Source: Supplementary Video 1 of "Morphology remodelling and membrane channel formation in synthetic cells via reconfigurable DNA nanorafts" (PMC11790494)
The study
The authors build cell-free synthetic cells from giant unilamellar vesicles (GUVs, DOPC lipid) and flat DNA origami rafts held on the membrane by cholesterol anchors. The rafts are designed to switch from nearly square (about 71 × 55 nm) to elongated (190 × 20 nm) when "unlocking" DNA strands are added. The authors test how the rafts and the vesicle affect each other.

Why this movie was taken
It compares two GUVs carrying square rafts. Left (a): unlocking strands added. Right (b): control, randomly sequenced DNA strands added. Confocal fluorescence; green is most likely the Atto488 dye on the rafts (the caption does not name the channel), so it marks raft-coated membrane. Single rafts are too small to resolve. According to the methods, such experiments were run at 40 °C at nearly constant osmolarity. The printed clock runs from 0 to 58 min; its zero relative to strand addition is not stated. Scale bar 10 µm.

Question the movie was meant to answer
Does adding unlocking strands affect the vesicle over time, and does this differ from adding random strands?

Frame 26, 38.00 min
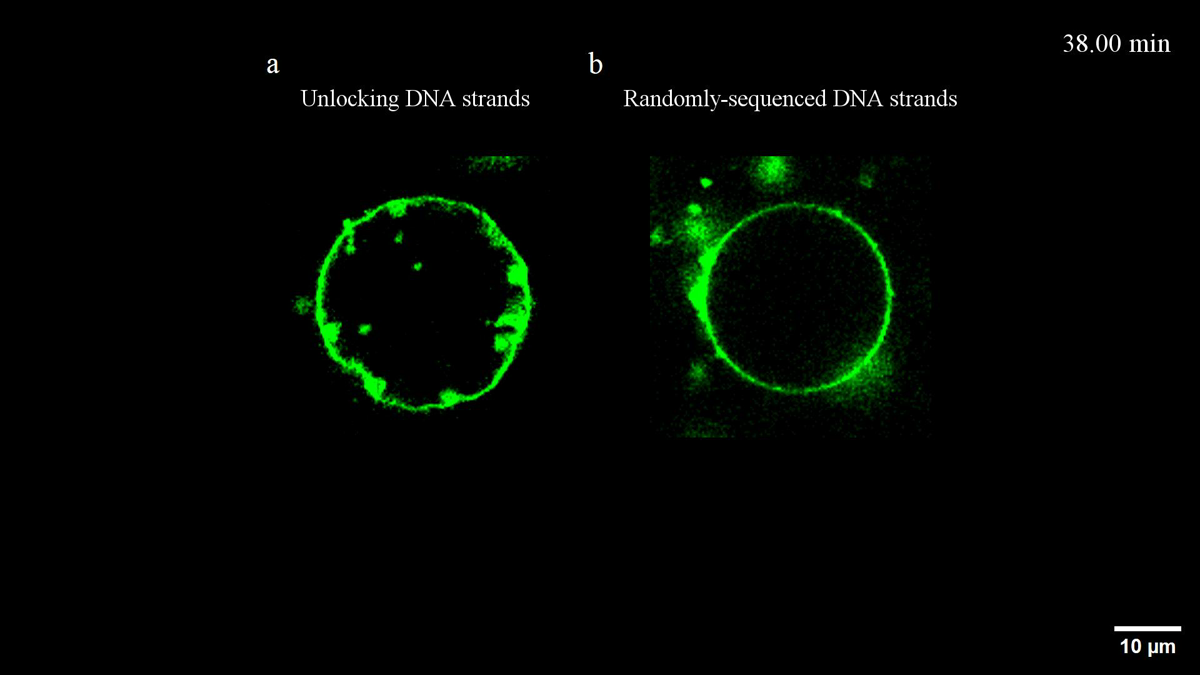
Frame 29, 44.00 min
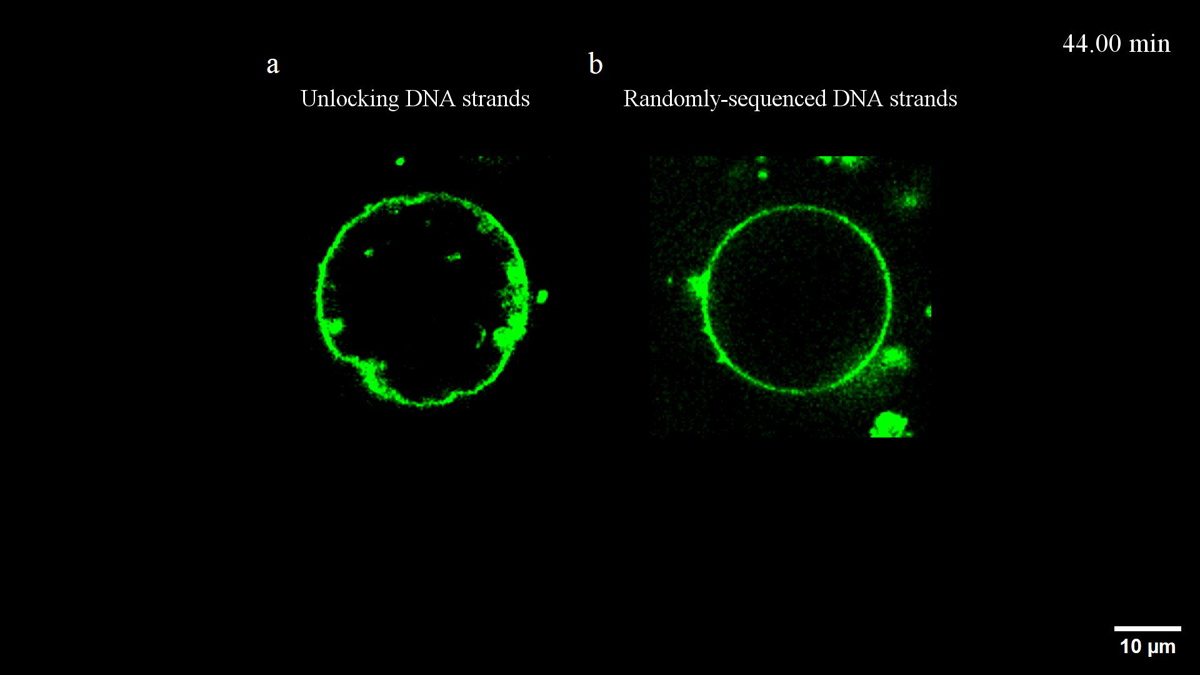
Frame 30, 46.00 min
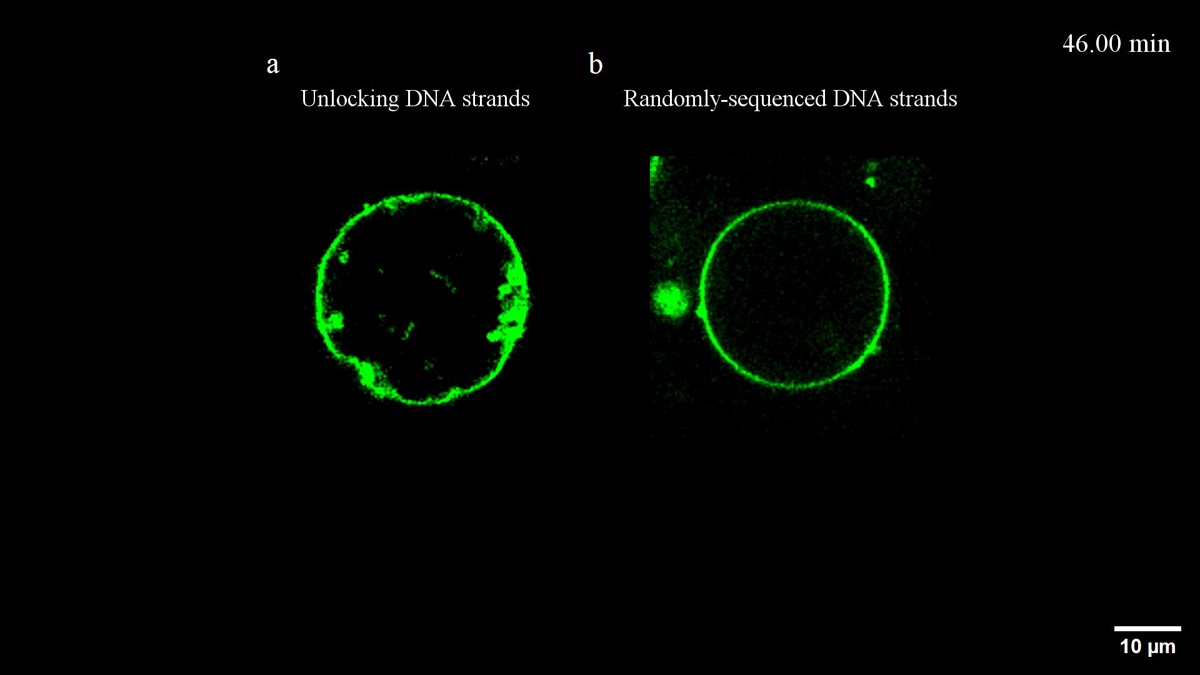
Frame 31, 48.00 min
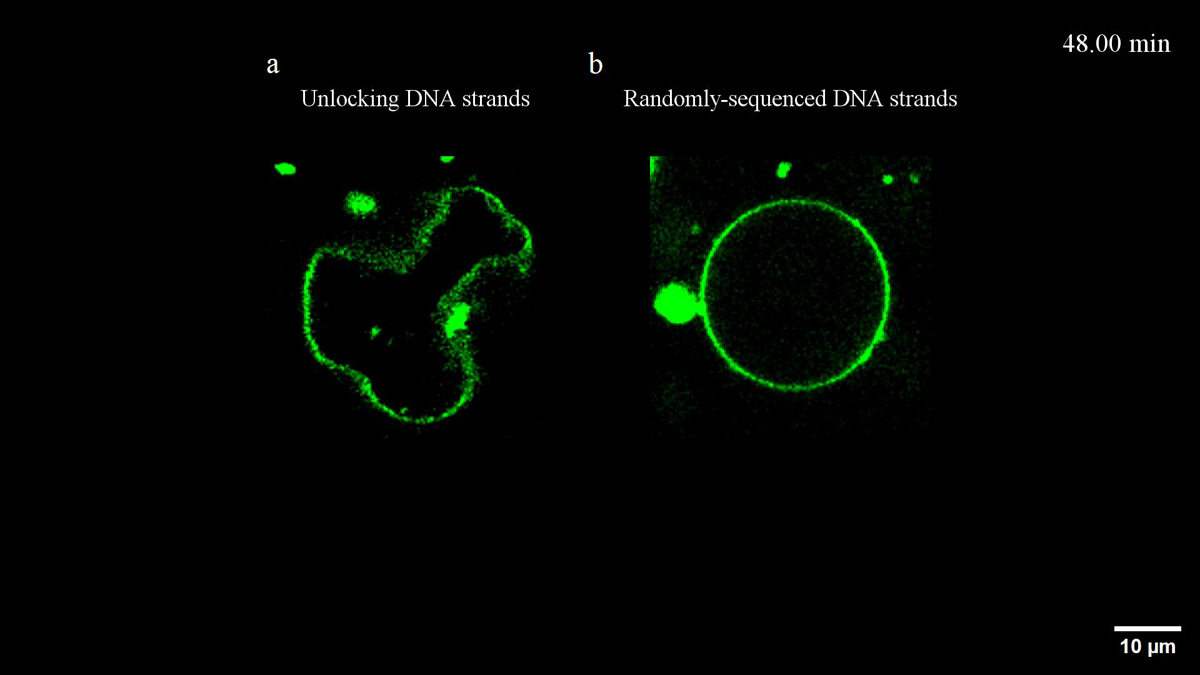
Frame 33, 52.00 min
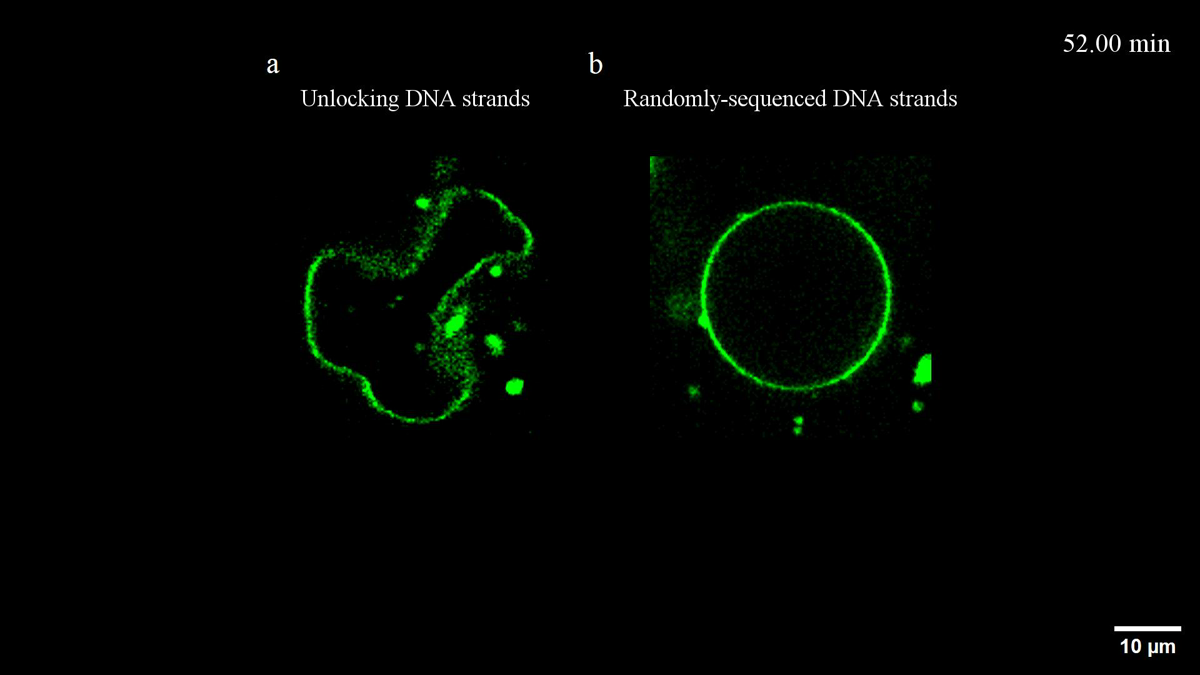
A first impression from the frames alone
Second transition: many small inward folds are replaced by a few large lobes with less lumen. Seen: at 46 min the vesicle is nearly round with several folds. At 48 min it is three-lobed, most small buds are gone, the clear lumen in section is about 20% smaller and the contour is longer. Inference: the membrane stored in micrometre-scale folds opens into the main outline, a coarsening from short-wavelength wrinkles to a few deep folds, as compressed elastic sheets can show. A brief leak or pore that released lumen would supply the slack. The early folding and this collapse may have different causes. No simultaneous control exists.

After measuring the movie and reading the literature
Vesicle's sudden collapse falls on a doubtful time-line
One DNA-coated vesicle looks finely folded in one stretch of the movie and deeply lobed in the next, but the movie replays frames in both panels, so the apparent two-minute jump cannot be read as a real sudden transition.

The speed and cause of this change cannot be tested here: there is no raw time-stamped stack, volume, lipid channel or lumenal dye, and everything below concerns one vesicle.

That vesicle has two distinct appearances. From 22 to 46 min it is nearly round, with several inward folds up to about 4 µm deep. From 48 min it has large lobes, with two dents about 8-9 µm deep. Between frames 30 and 31 the clear lumen in section falls 17-19% and its contour lengthens 14-17%, at two thresholds. So the first reader's description of the two frames is largely right, although the loss of small bright spots holds at only one threshold.

What fails is the time between them. In the control panel, 7 of 30 time points (46-58 min) are pixel-exact copies of 2-14 min. In the treated panel, 3 of 30 (34-38 min) are the images of 28-32 min moved by a few pixels: their fine grain matches at 0.98, whereas no other pair there exceeds 0.83 and Video 3 has no replay. The printed clock is therefore not a faithful record. A cut exactly at 46/48 min is not proved. Brightness, neighbour and grain all change there, but a real large deformation could cause part of that.

It is probably the same vesicle: hull size is similar and one notch keeps its direction and radius. This is inference, since a notch could coincide by chance.

The proposed mechanism, small folds opening into a few large ones after a leak, is untested. A longer outline in one section does not show released membrane, because flattening a sphere at constant area could lengthen it more. A smaller section is not a smaller volume, and the hull area actually rises at the jump. The dents do not grow where the folds had been (rank 37 or 30 of 72 rotations, positive control first). The section goes on shrinking from 486 to 401 µm2 during 48-58 min, which tilt or drift could also give.

The source paper already reports the main course: deformation by 30 min, deeper at 60 min. Its galleries show a few large dents at both 30 and 60 min, so large dents need not be a second stage. Hyperosmotic stress enhances remodelling, so ordinary water loss could supply slack. Origami deforming deflated vesicles and inward buds as an area store are known.

Verdict: real deformation, already reported; its suddenness is unsupported, and coarsening or leak cannot be judged. The useful by-product is a warning against reading kinetics from Supplementary Video 1.

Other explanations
These overlap and do not sum to 100%.
1. Real quick coarsening of folds into lobes (about 15%). For: fewer contour dents, longer section contour, notch kept. Against: no intermediate frame; unfaithful clock; lumen spots not fewer at threshold 45; dent pattern does not match earlier folds (rank 37 or 30 of 72 rotations, while the positive control ranks first, rho 0.81-0.89). By geometry a sphere with a 95 µm equator flattened at constant area can reach a perimeter of about 134 µm, so 122 µm needs no stored membrane.
2. Brief pore or leak (under 10%). For: section keeps shrinking. Against: hull area does not drop at the jump; a section is not a volume; no lumenal dye; planar-membrane recording shows no channel current without OmpF, which only weakly bears on a transient leak. Water loss would also do.
3. Tilt, rotation or focus change of an already lobed vesicle (about 20% as a contributor). For: diffuse green beside the dents; a round vesicle's section jumps 607 to 709 µm2 at 11/12. Against: the notch keeps its angle.
4. A different vesicle (about 20-25%). For: neighbour, brightness and grain differ; fold pattern does not match. Against: notch and hull size.

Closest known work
Nearest: PMC11790494 (source; opened): same system and same mild-to-deep progression; it gives no two-step dynamics, and the only thing left as new would be an abrupt switch, which this movie cannot support. PMC5824810 (opened): rigid curved DNA origami on GUVs gives tubules or shallow invaginations after osmotic deflation; no folds-to-lobes switch. PMC10859933 (opened): bare GUVs under hypertonic stress form inward buds of about 2 µm, some of which give area back on reinflation; no DNA coat, and release goes with swelling, not collapse. Abstracts only: PMC6081385 (inward nanotubes after deflation), PMC12550850 (strongly deflated adhered GUVs), PMC12874633 (crowding-induced buckling of hollow microgels, simulation).

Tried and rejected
Dents growing at earlier fold sites: plausible by eye, failed the rotation test while its positive control passed; only one notch persists. First segmentation stopped on an unclosed ring; replaced by adaptive closing. Pixel-grain autocorrelation could not separate recordings. Unshifted correlation missed the panel a replay; registration found it. Black-level clipping prevents separating a gain change from dimming or bleaching.

